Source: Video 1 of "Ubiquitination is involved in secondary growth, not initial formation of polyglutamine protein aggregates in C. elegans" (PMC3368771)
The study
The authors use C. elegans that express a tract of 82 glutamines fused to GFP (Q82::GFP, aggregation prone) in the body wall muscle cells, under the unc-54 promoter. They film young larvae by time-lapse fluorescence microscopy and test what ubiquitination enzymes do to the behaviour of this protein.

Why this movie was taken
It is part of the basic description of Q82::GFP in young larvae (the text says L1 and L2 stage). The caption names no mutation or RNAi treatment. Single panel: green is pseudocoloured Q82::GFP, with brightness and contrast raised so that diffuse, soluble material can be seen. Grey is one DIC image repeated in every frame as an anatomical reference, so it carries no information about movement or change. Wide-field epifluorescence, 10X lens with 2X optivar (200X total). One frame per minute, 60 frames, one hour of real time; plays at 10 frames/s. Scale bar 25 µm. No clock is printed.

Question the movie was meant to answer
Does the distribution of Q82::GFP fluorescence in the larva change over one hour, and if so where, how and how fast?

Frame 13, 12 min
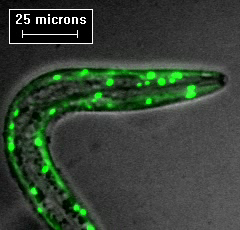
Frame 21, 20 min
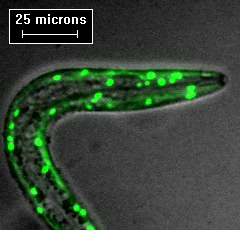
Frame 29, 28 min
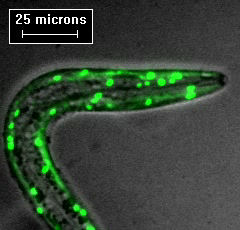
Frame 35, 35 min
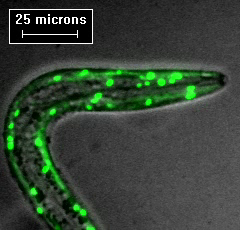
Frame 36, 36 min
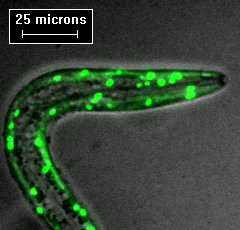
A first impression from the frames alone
New inclusions repeatedly nucleate against old ones instead of the old ones growing. Frames: at three separate places the new Q82::GFP focus arises as a distinct second body touching or nearly touching an older focus (outer bend and opposite strip from about 10-13 min; inner bend distinct by about 40-52 min). The older partner does not visibly take up the material. Random nucleation along strips tens of micrometres long would seldom put so many sites within a few micrometres of existing foci. Inference: the pairs may be foci at abutting ends of neighbouring muscle cells, a shared subcellular site that favours assembly, or seeding across a cell border. Within one cell, an older focus with a growth-competent surface would be expected to absorb soluble protein first. Saturation could hide growth of the older partner, and strips from different depths overlap in projection.

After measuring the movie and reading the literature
New protein clumps beside old ones: probably chance
In one worm larva, three of six clear new protein clumps appeared about 4 micrometres from older clumps, which is not clearly more than chance predicts in muscle so crowded with clumps, and the movie cannot tell whether the older clumps were growing.

The movie lacks the two tests this finding most needs: a marker of muscle cell borders and depth information. The test that can be run, distance against chance, does not clearly support it, and it rests on one larva.

Muscle cells here hold much soluble Q82::GFP and many inclusions at the start. Over the hour six clear new inclusions form. Three (outer bend, opposite strip, inner bend) appear as separate bodies 3.6-4.2 µm from an older one, as the first reader saw. The inner-bend case is weak: the site was bright at the start, and its sharpest rise coincides with a general brightness step. The other three, at 6.6-10.1 µm, were left out of the argument, and in Video 2 the only new inclusion forms 13 µm away.

Old inclusions are dense: about 23-35% of permitted positions lie within 4.3 µm of one. Three of six gives P=0.35 over the strip area and 0.05-0.26 along midlines. The tightest null, with the opposite-strip duplicate dropped, gives 0.03, and counting doubtful spots gives 0.006-0.17 depending on the null. Power is low (23-54% for a true share of 60%), so a moderate bias is neither shown nor excluded.

"Instead of the old ones growing" cannot be decided here. Nine of nine old inclusions without a new partner enlarge in raw area, but distant diffuse strip brightens by 14% as well; after dividing by that gain only one of nine clearly grows. The outer-bend partner does not enlarge, the inner-bend partner is ambiguous, and the third is fused with its neighbour. The growth rate the paper reports, about 9% per hour, would be missed in this saturated display.

Diffuse signal falls near some new inclusions: around four of six the loss exceeds the 75th percentile of random positions, around one it exceeds the 95th, and around the inner-bend one there is none. Video 2 shows clear loss. That the stretches of loss are single cells is inference; seeding and a shared site are untested.

The source paper reports the surviving biology: rapid formation with loss of diffuse protein, then slow growth of aggregates. It does not analyse spacing, and its Methods left close aggregates out of measurement. I found no published spacing analysis. In yeast, huntingtin usually makes one inclusion per cell; in worm muscle, another prion domain's foci do not move between cells.

Verdict: pairs real, preference unproven, chance the best reading, lack of growth undecided; low interest.

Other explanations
1. Abutting ends of neighbouring cells, or a shared favoured site (about 15%). For: E's old neighbour lies outside or at the edge of E's stretch of loss. Against: E and the Video 2 focus form with loss on both sides, not at an old focus; A's weak loss extends past its partner. Untested: no membrane marker.
2. Seeding by the older focus, in the cell or across a border (about 6%). For: three pairs at 3.6-4.2 µm; partner A does not enlarge (-8%). Against: no clear excess over chance; 3 of 6 events and Video 2 away from old foci; no visible transfer. Untested.
3. Projection overlap at different depths (part of the main explanation for some pairs). For: wide-field 10X; the Methods mention overlap in Z. Untested.
4. Artefact of drift, focus, contrast or compression creating the pairs (about 4%). Against: vertical drift about 0.3 px and foci that persist for 30-45 frames. For, in part: D's timing falls on a brightness step, and distant diffuse strip gains 14%.
5. Old foci unable to grow (about 5%). Not decidable in this movie: raw area rises in 9 of 9, but the general 14% brightening accounts for most of it. Against: the paper measures positive growth of old aggregates in every group (Fig. 3, Table 2).

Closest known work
Nearest: PMC3368771 (opened; source). Same strain and movie; fast formation with loss of diffuse signal, slow growth of old aggregates. What differs: no spatial analysis. What is left as new is only a 3-of-6 proximity count that is not clearly above chance.
PMC1952058 (opened at passages): Q82:GFP in C. elegans, aggregate size and number after Ubc RNAi; proposes small aggregates join into larger ones; no new-to-old spacing in the passages seen.
PMC8368079 (opened at passages): mutant huntingtin in yeast; most cells form one inclusion above a threshold concentration, and material returns to an existing core; differs in that cells rarely hold two.
PMC3610634 (opened at passages): prion domain in C. elegans muscle; vesicles move between cells but foci do not; no unregulated passage of cytosolic protein. It bears on the cross-border idea, with a different protein.
PMC4746889 (opened at passages): tracks single aggregates in C. elegans muscle over days; no new-to-old distances in the passages seen.
PMC3816611 (opened at passages): polyQ40 aggregation differs between head and body-wall muscle, so location bias is known between cell subsets.
PMC5578932 and PMC11330488 (abstracts only): secondary nucleation on fibrils in vitro; molecular scale.

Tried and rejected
My own first reading, that isolated old foci grow, was withdrawn: a 14% brightening of distant diffuse strip accounts for most of the area gain. Whether that brightening is lamp, display or new protein is unknown. The reading that each new focus drains a muscle cell was narrowed: 4 of 6 exceed the 75th percentile of random centres, one exceeds the 95th, D shows none. Automatic peak detection flagged weak texture maxima as new; only spots with a sustained large rise were kept. Uncorrected half-disc area made partner A seem to shrink by a third or more; tracking its 1.3 px shift left about -8%. Peak brightness is useless for old foci because the display is near saturation. The near-simultaneous start of A, B, C and E was not pursued, because it straddles a compression keyframe. Ten literature searches found no new-to-old spacing study in this system; only openly licensed papers could be searched.

